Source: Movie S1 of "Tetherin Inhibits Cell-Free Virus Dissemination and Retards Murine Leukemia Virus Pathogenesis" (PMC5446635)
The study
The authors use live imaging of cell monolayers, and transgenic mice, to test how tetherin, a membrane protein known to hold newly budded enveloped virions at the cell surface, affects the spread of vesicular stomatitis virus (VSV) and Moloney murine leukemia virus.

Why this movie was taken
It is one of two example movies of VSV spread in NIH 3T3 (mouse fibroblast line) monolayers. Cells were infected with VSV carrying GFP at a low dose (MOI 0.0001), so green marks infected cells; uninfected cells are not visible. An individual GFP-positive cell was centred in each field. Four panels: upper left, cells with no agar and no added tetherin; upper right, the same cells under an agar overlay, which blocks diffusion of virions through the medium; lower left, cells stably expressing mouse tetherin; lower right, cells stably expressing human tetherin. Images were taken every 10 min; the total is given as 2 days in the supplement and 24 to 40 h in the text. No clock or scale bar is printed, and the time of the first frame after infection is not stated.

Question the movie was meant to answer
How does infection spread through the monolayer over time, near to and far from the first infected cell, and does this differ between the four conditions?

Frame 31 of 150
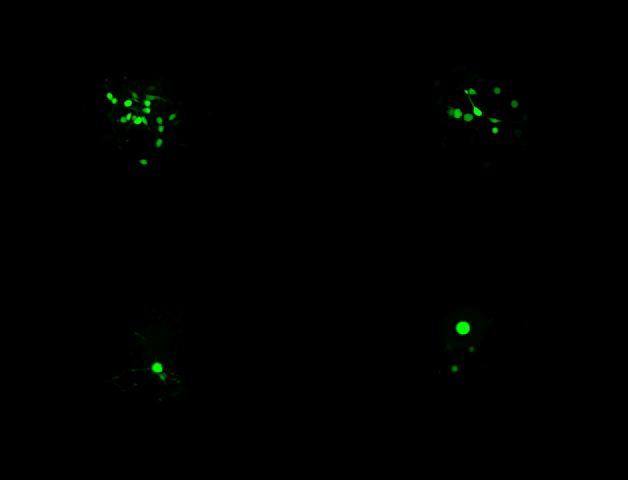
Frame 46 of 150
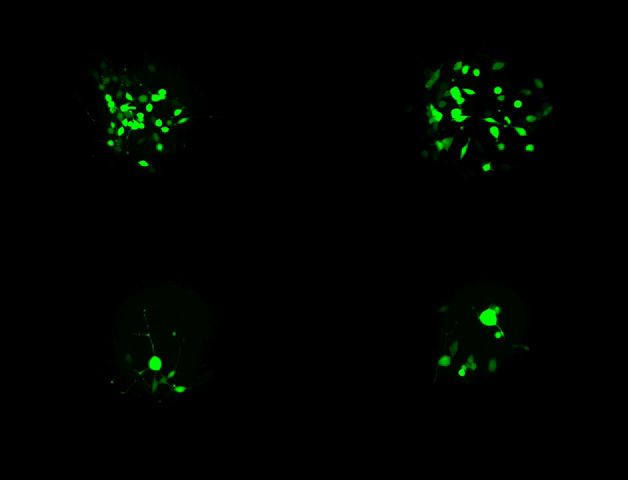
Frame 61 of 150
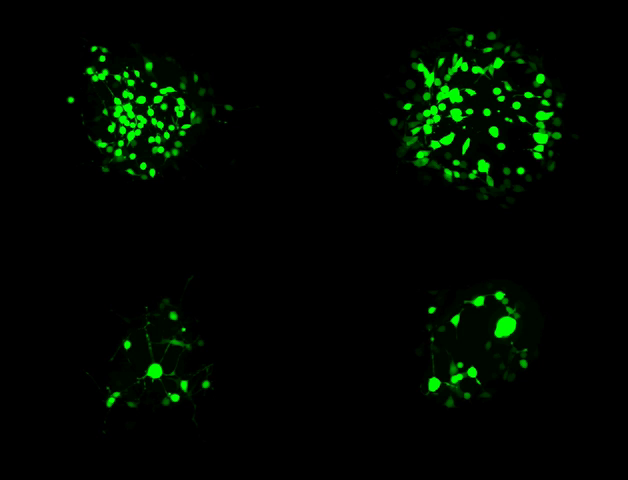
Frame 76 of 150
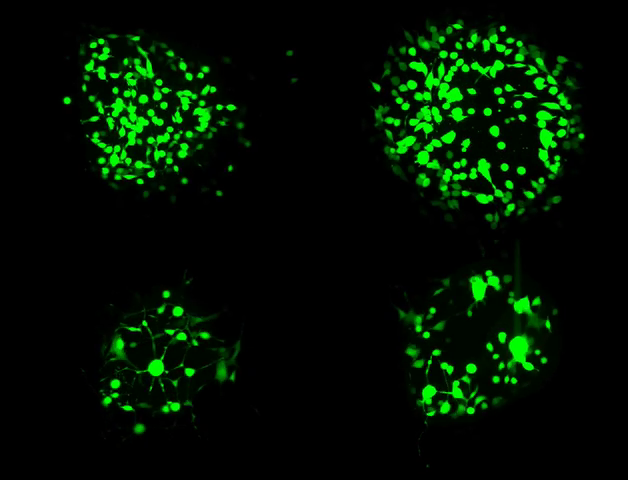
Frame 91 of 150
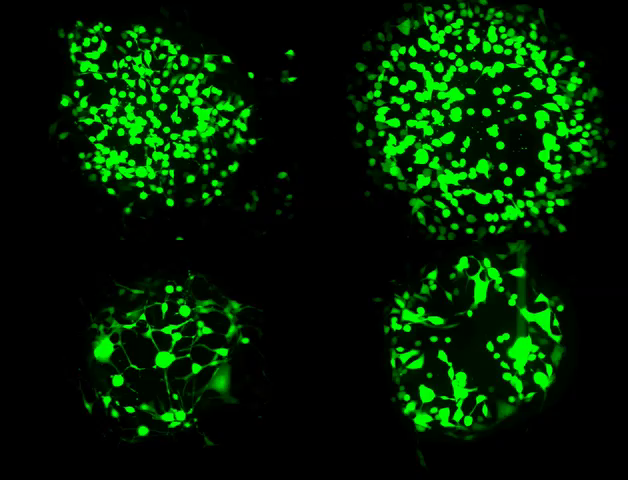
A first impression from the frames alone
The founder body moves off its original site in steps as it merges with neighbours, and the hole opens near where it began. Seen: by eye, the brightest body moves about four of its initial diameters toward one side of the focus between frames 31 and 76. Jumps come around frames 34-41 and 54-65, when it elongates or takes in neighbours, and it stays almost still from 44 to 54. A round infected cell beneath it moves less than about one founder diameter up to frame 54, so stage drift does not explain the early steps. The founder's starting site ends up close to the GFP-dark interior, while the founder sits near the ring. Inference: each merger may pull the body toward the cell it took in, so a growing syncytium could travel by fusion and pull free of its original adhesions. The notes describe the growth but not this displacement.

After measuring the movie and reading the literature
First infected cell shifts as focus hollows
In one human-tetherin field, the first virus-infected cell moves about five of its own diameters in uneven jumps while a gap without infected-cell signal opens where it began; only two of its five largest jumps coincide with a clear gain in size, so merging is not shown to drive the movement.

The first infected cell in this human-tetherin field does leave its place. This is one founder in one field. Mask overlap holds one body from frame 14 to 91. Between frames 31 and 76 its centroid moves 62 px and its core 58 px, about five initial diameters, while neighbouring bodies show a median shift of 0-1 px per frame. The motion is uneven, with large steps at 35-36, 40-41, 57-58 and 60-62 and little from 44 to 54. The first reader missed that the cell had already moved 18 px by frame 31, as a rounded single body.

The gap is also real. The area within 20 px of the founder's first site is almost free of GFP from frame 60 to 130, and the largest void lies 2-7 px from that site. Whether it is bare or holds dark cells cannot be seen.

The cause is untested: the movie has no membrane, nuclear or bright-field channel. The proposed rule, that each merger pulls the body toward the absorbed cell, fares poorly. Two of the five largest steps coincide with an area gain above 40 px; two of the four such gains bring almost no step; overall Spearman is 0.07, p 0.66. One episode fits: at 57-58 the body gains 90 px and jumps toward vanishing neighbours, and at 60-62 it moves into a former lobe's position. Saturation weakens area as a measure of fusion.

Other fields neither settle nor repeat the whole picture. The S2 human-tetherin founder moves about 40 px; of two mouse-tetherin founders, one moves about 42 px and one grows but stays within 9 px. A persistent centred void occurs in 2 of 8 VSV fields, one of them agar without added tetherin, and not in S2 human tetherin.

I favour, at about 55%, a loosening focus: about 62 of 74 other bodies here moved outward. Two results speak against it as a full account. All 8 fields drift outward (75-85% of tracks) though only 2 hollow at the origin, and only 30 of the founder's 134 px path is outward. No permutation null was run.

The paper states that tetherin enhances syncytia and cell death, and Fig. 1D shows a dark centre, but no founder movement was found in the passages and figures read. Central clearing with infected cells migrating from the first site is published for vaccinia (PMC2794559). What remains new is a measured founder path in one VSV field: a modest case of known behaviour.

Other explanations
1. Each merger pulls the founder toward the absorbed cell (about 25% as main cause).
For: 2 of the 5 largest steps coincide with an area gain above 40 px (57->58, +90; 40->41, +52). At 57->58 the step points within 6 degrees of two bodies that vanish as separate peaks, a third lying 41 degrees off. A delayed pull after 57-60 could explain 60->62, whose first step points at a former lower lobe.
Against: 3 of the 5 largest steps have gains of -3, +5 and +26 px; 2 of the 4 gains above 40 px come with steps of only 2.2 and 2.8 px. Over 45 frame pairs step and gain are uncorrelated (Spearman 0.07, p 0.66), with no strong lag from -4 to +4 frames. The S1 mouse-tetherin founder grows from about 64 to 243 px with almost no net displacement. Saturation means this test could miss a real link.

2. Active crawling of a living syncytium (about 15%). For: the sideways path, large excess over neighbours, elongation and processes at 41-44. Against: mostly a sphere; no actin or bright-field image.

3. Stage drift or identity swap (<3%): against it, near-zero median shifts and continuous overlap.

4. Centroid inflation by added lobes (<3%): the core gives 58 px.

On the hole: a void at the origin may be ordinary geometry of an outward-spreading focus once the founder leaves and the centre stays dark. Against that as a full account, 6 of 8 fields lack one. Bare substrate, dead cells and uninfected cells cannot be told apart.

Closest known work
Nearest: PMC2794559 (opened), vaccinia plaques in BS-C-1 cells imaged every 10 min for 48 h. Same: central clearing from loss of cell-cell adhesion, contraction and migration of infected cells away from the initial site. Differs: poxvirus with an F11/RhoA mechanism; no syncytium or founder track in the passages read. What is left as new: a measured founder path and an off-centre growing founder in VSV with tetherin, in one field.

PMC4690882 (opened): HIV-1 T-cell syncytia migrate in 3D gels. Same: virus-made syncytia can move. Differs: T cells, amoeboid crawling, no monolayer hole.

PMC8310316 (opened): VSV plaques in Vero cells with a core of late-stage death inside a wider ring. Differs: no displacement or tetherin in the passages read.

PMC5446635 (source, opened): syncytium and death stated, displacement not found.

PMC5720808 (not opened): VSV-G and tetherin, about particle release.

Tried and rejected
Stage drift; identity swap; centroid inflation by lobes; step-merger correlation at lags -4 to +4; jump direction against vanished neighbours (a check was cut off and used dim peaks; repeated); hole at the founder site as a tetherin effect (absent in S2 human tetherin, present in S2 agar). Not run: permutation null for outward drift, same-length comparison of founder and neighbour tracks. Searches for VSV/tetherin syncytia, moving syncytia (20, 21, 30, 35) and outward movement in plaques (24, 25, 36) gave no paper describing this founder displacement.

